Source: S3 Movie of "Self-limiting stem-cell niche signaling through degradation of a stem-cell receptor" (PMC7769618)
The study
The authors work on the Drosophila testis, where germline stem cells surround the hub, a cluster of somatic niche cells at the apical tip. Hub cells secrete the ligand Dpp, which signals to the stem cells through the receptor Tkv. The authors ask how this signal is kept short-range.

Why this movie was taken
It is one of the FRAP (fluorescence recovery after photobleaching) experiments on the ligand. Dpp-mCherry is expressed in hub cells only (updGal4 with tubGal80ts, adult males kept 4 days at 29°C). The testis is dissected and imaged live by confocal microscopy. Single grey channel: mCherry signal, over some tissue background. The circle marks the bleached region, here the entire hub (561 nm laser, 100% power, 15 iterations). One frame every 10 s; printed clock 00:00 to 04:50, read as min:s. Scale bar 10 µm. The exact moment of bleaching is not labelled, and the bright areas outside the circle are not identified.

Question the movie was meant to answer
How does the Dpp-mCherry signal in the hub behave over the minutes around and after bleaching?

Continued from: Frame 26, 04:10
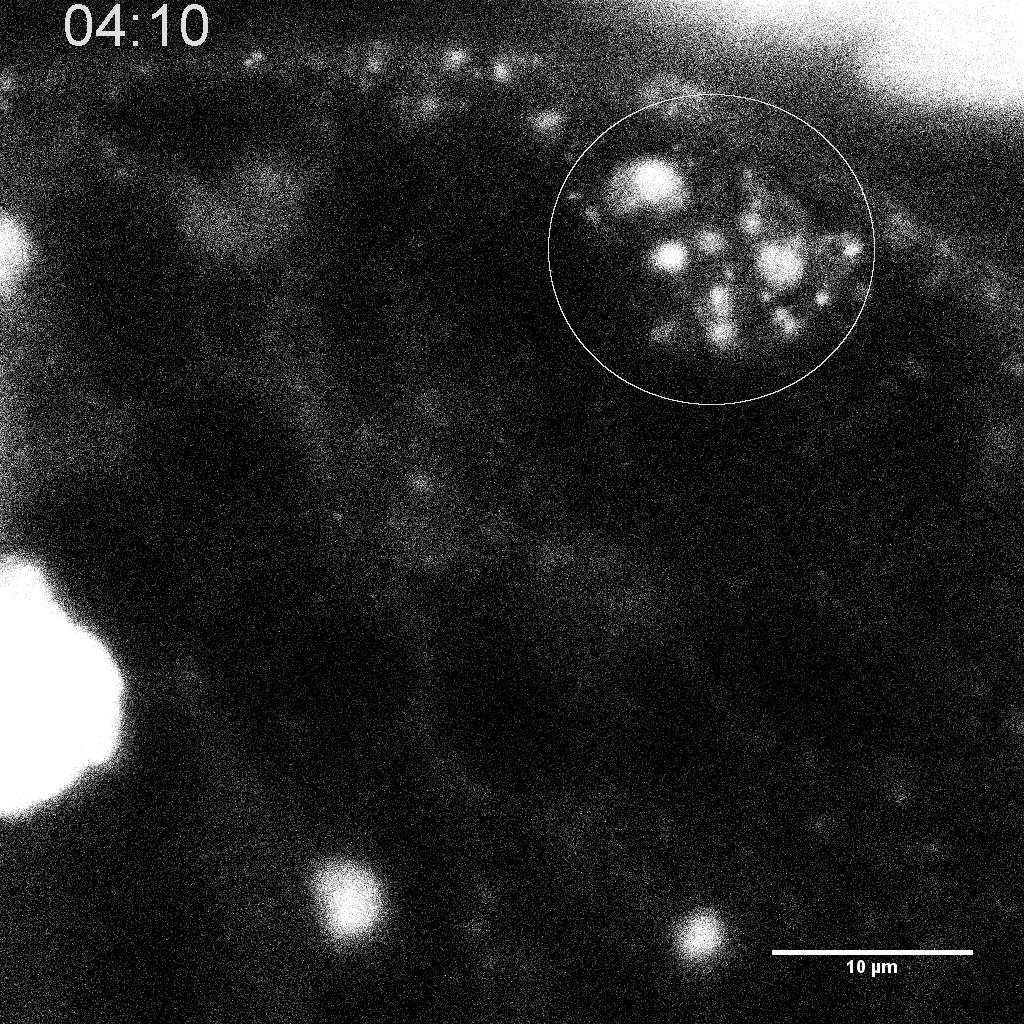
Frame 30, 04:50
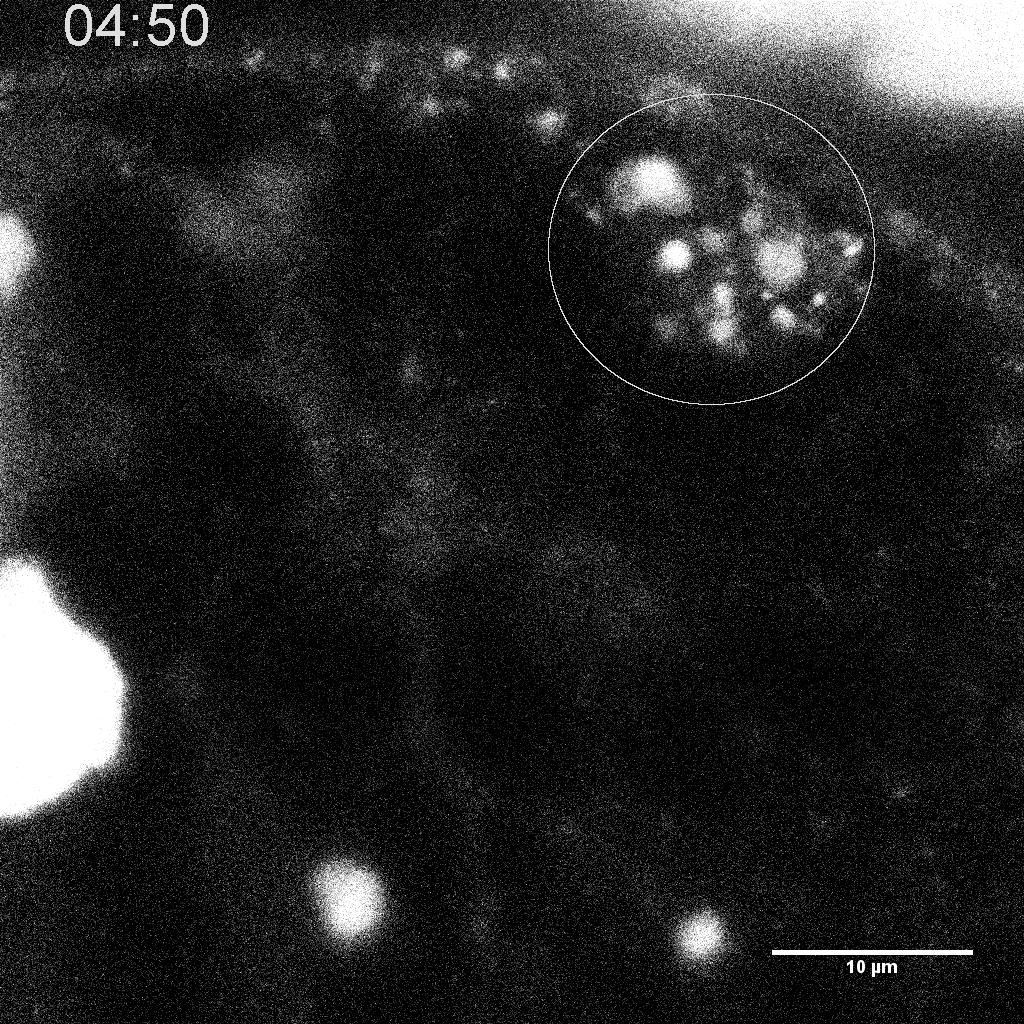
The hub ends the movie without further replenishment of its Dpp-mCherry, 280 s after the first post-bleach frame. The space between bodies stays dim and no gradient advances from the germ cells, so the total remains at the low plateau reached earlier. Dpp made since the bleach, if any, contributes too little mature mCherry to see, and any unbleached ligand outside the hub does not return in appreciable amounts.

Several interior bodies now look softer. The large outer body and two smaller ones beside it dim and broaden, while others stay sharp. This is more likely a local tilt or depth change in the hub than ligand leaving, because the hub's total does not fall. Near the outer side, the two-lobed body becomes more compact with a faint extension, while the small spot beside it remains separate. This could be compartment remodelling or the same tilt, and the lasting separation modestly favours clustered vesicles over one continuous tubule.

The residual ligand thus stays in long-lived compartments, probably endolysosomal. Because the whole hub was bleached, this result cannot measure Dpp mobility within it; bleaching only part of the hub would test that.

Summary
Hub cells make Dpp and secrete it to the surrounding germline stem cells, which bind it through Tkv; in other work this signalling represses differentiation (PMC12458193). At 00:00 Dpp-mCherry crowded the hub as puncta and bodies up to about 4 µm across, while the germ cell region was nearly dark. By 00:10 bleaching had removed at least two-thirds of this signal, leaving the densest bodies dimmer but recognisable.

From 00:10 the residual signal rose slightly, by about 8% by 00:50 and 10 to 11% by 02:10, then stayed flat to 04:50. This restored at most about 6% of the loss. The space between bodies stayed dim, and no signal advanced from the germ cells. Otherwise residual ligand was rearranged: one punctum moved about 1 µm between 03:50 and 04:00 and then slipped partly back, and a rod visible at 03:30 became a compact body plus a separate spot by 04:50. Some large bodies shifted by about 1 µm over the whole movie, partly with the tissue, and several blurred at the end. Most are probably secretory or endolysosomal stores, although the movie does not identify them.

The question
The Dpp-mCherry signal drops sharply between 00:00 and 00:10, recovers very slightly over the next one to two minutes, and then plateaus through 04:50. The loss and the lack of substantial recovery are clear by eye; the small rise needs measurement. The 6% is an upper limit, because saturation at 00:00 hides part of the loss. In the study's companion movie (S2), a bleached patch away from the hub regains about half of its lost signal in roughly three minutes while the hub is left unbleached. A mobile fraction can thus be seen when a supply of bright ligand remains, and the hub's failure to refill fits bleaching of the source. Other work also finds a mobile fraction of tagged Dpp outside the niche (PMC10850516). The movie answers only partly why recovery is so small: internal mobility is untested, slow mCherry maturation could hide new synthesis, and some residual signal may be autofluorescence. One testis cannot establish how signalling stays short-range.

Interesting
1. The densest ligand bodies remain distinct for 280 s and do not visibly fill the space between them. They could be lysosomes storing mCherry after Dpp is degraded, slow secretory compartments, or partly autofluorescent. Persistence is clear; identity is uncertain. Lysosomal and Golgi markers, hubs without Dpp-mCherry, and bleaching single bodies would separate these.

2. The small early rise appears in both bodies and haze and slows within about a minute. It could be a small mobile pool exchanging from less bleached depths, or mCherry returning from a dark state. The rise is well above noise, its cause open. Bleaching fixed hubs would reveal the fluorophore's share, and bleaching half a hub would reveal exchange.

3. A punctum beside a dark, faintly rimmed centre moves about 1 µm between 03:50 and 04:00, then returns part of the way, and the nearby rod becomes a compact body with a separate spot. Cytoskeletal transport of vesicles and division of a tubule could explain these, but tilt or depth change remains possible. Movement is moderately certain, mechanism weakly supported. Faster volumetric imaging with endosome markers, with and without microtubule depolymerisation, would test it.

